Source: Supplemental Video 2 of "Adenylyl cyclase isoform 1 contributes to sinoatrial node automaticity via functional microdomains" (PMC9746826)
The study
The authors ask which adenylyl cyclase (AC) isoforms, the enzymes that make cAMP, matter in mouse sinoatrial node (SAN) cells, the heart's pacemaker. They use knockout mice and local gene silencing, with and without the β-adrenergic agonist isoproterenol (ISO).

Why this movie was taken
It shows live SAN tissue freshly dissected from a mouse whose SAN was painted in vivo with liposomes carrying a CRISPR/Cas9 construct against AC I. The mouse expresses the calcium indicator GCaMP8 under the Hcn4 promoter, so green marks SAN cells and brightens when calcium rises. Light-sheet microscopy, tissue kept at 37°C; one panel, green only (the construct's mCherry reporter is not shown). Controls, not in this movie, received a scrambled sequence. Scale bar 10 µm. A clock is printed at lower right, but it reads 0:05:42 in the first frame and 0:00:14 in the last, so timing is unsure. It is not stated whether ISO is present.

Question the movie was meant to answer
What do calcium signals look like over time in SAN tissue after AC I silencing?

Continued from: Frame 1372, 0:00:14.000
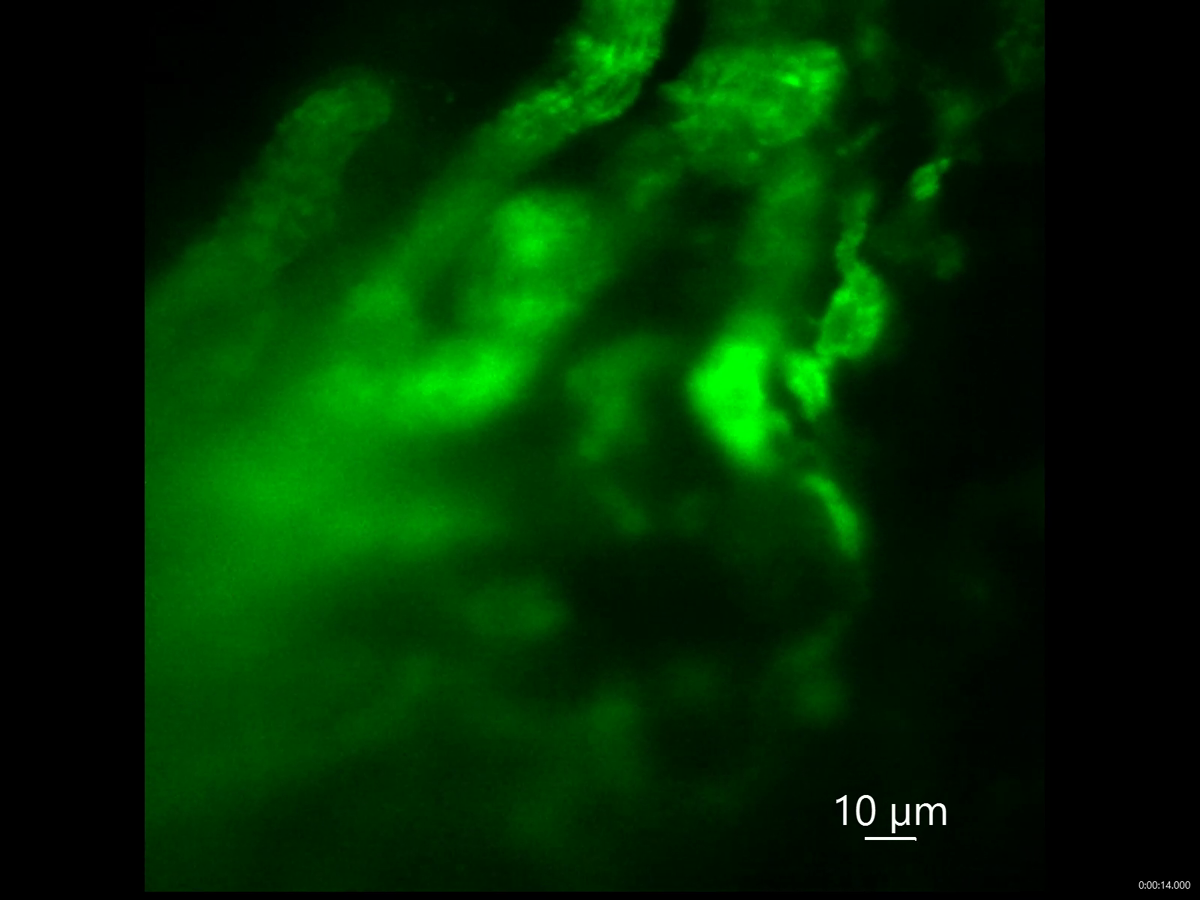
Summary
Pacemaker cells cycle calcium between the sarcoplasmic reticulum, cytosol and exterior. From other work, calcium-stimulated AC raises cAMP, which acts on HCN4 and PKA targets (PMC10150214). After AC I silencing of unknown extent, cycling persisted from 5:42 to 9:59 and after the clock reset. The oval cell and thin strand always rose together, every 5.96 images (nominally 6 s), while the lower-edge body and curved processes followed 3.65 images. The brightest compact cell had three long elevations (from 5:55, 7:21 and 9:02), each crossing the cell as a wave in two to three images and lasting about 13-15 at saturation. The crescent-shaped cell released calcium in irregular local bouts, some spreading as waves (9:29) and some fading (9:38, 0:08-0:10). The upper strands stayed nearly steady.

At the reset the whole tissue brightened, most in the compact and small edge cells, then dimmed over 14 s. The clock would wrap after 600 images, and the upper strands are brightest at 0:00 and dimmer at 5:42 and 9:59. This is probably the recording's true start, with bleaching plus some calcium or light response.

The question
Partly. Calcium signals after AC I silencing are repeated, differ between cells and include local waves and long plateaus. The oval cell gives the best evidence: over 40 regular rises with no progressive rundown.

The movie does not show what AC I does. There is no scrambled control, editing in each cell is unknown, and ISO is unstated. The clock advances exactly one second per image and may simply count images. Six seconds would be very slow for a mouse node at 37°C; at about 30 images per second it would be an ordinary five beats per second. Only spacing in images is secure.

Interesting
1. The oval cell's rises stay within about 0.3 image of a constant period for 258 images. If images are truly one second apart, aliased beats at several per second would need to hold phase over a thousand beats, which natural beat variability makes unlikely. A real slow rhythm or a wrong clock is likelier (moderate to high confidence). Verified frame times and simultaneous voltage recording would decide.

2. Neighbouring groups keep different rhythms with no fixed phase. One shared beat answered by every cell could not give two apparent periods, so drive or conduction differs (high confidence for separate rhythms, low for cause). Other imaging finds node cells with different rates or none (PMC9780451). The curved process moves with the faster rhythm, so contraction adds to its signal. Blocking contraction, then mapping voltage and calcium with connexin and cell-type staining, would help.

3. The compact cell's wave started at its upper end twice and its lower end once, without its small neighbours following (high confidence for the events, low for mechanism and cell type). Its plateau is far longer than the oval cell's transient and could be an interstitial-type or overloaded cell. The crescent likewise starts at several sites. Fast volumetric imaging with ryanodine, IP3 receptor or SERCA block, compared with scrambled controls and mCherry-identified cells, would test this and any AC I dependence.

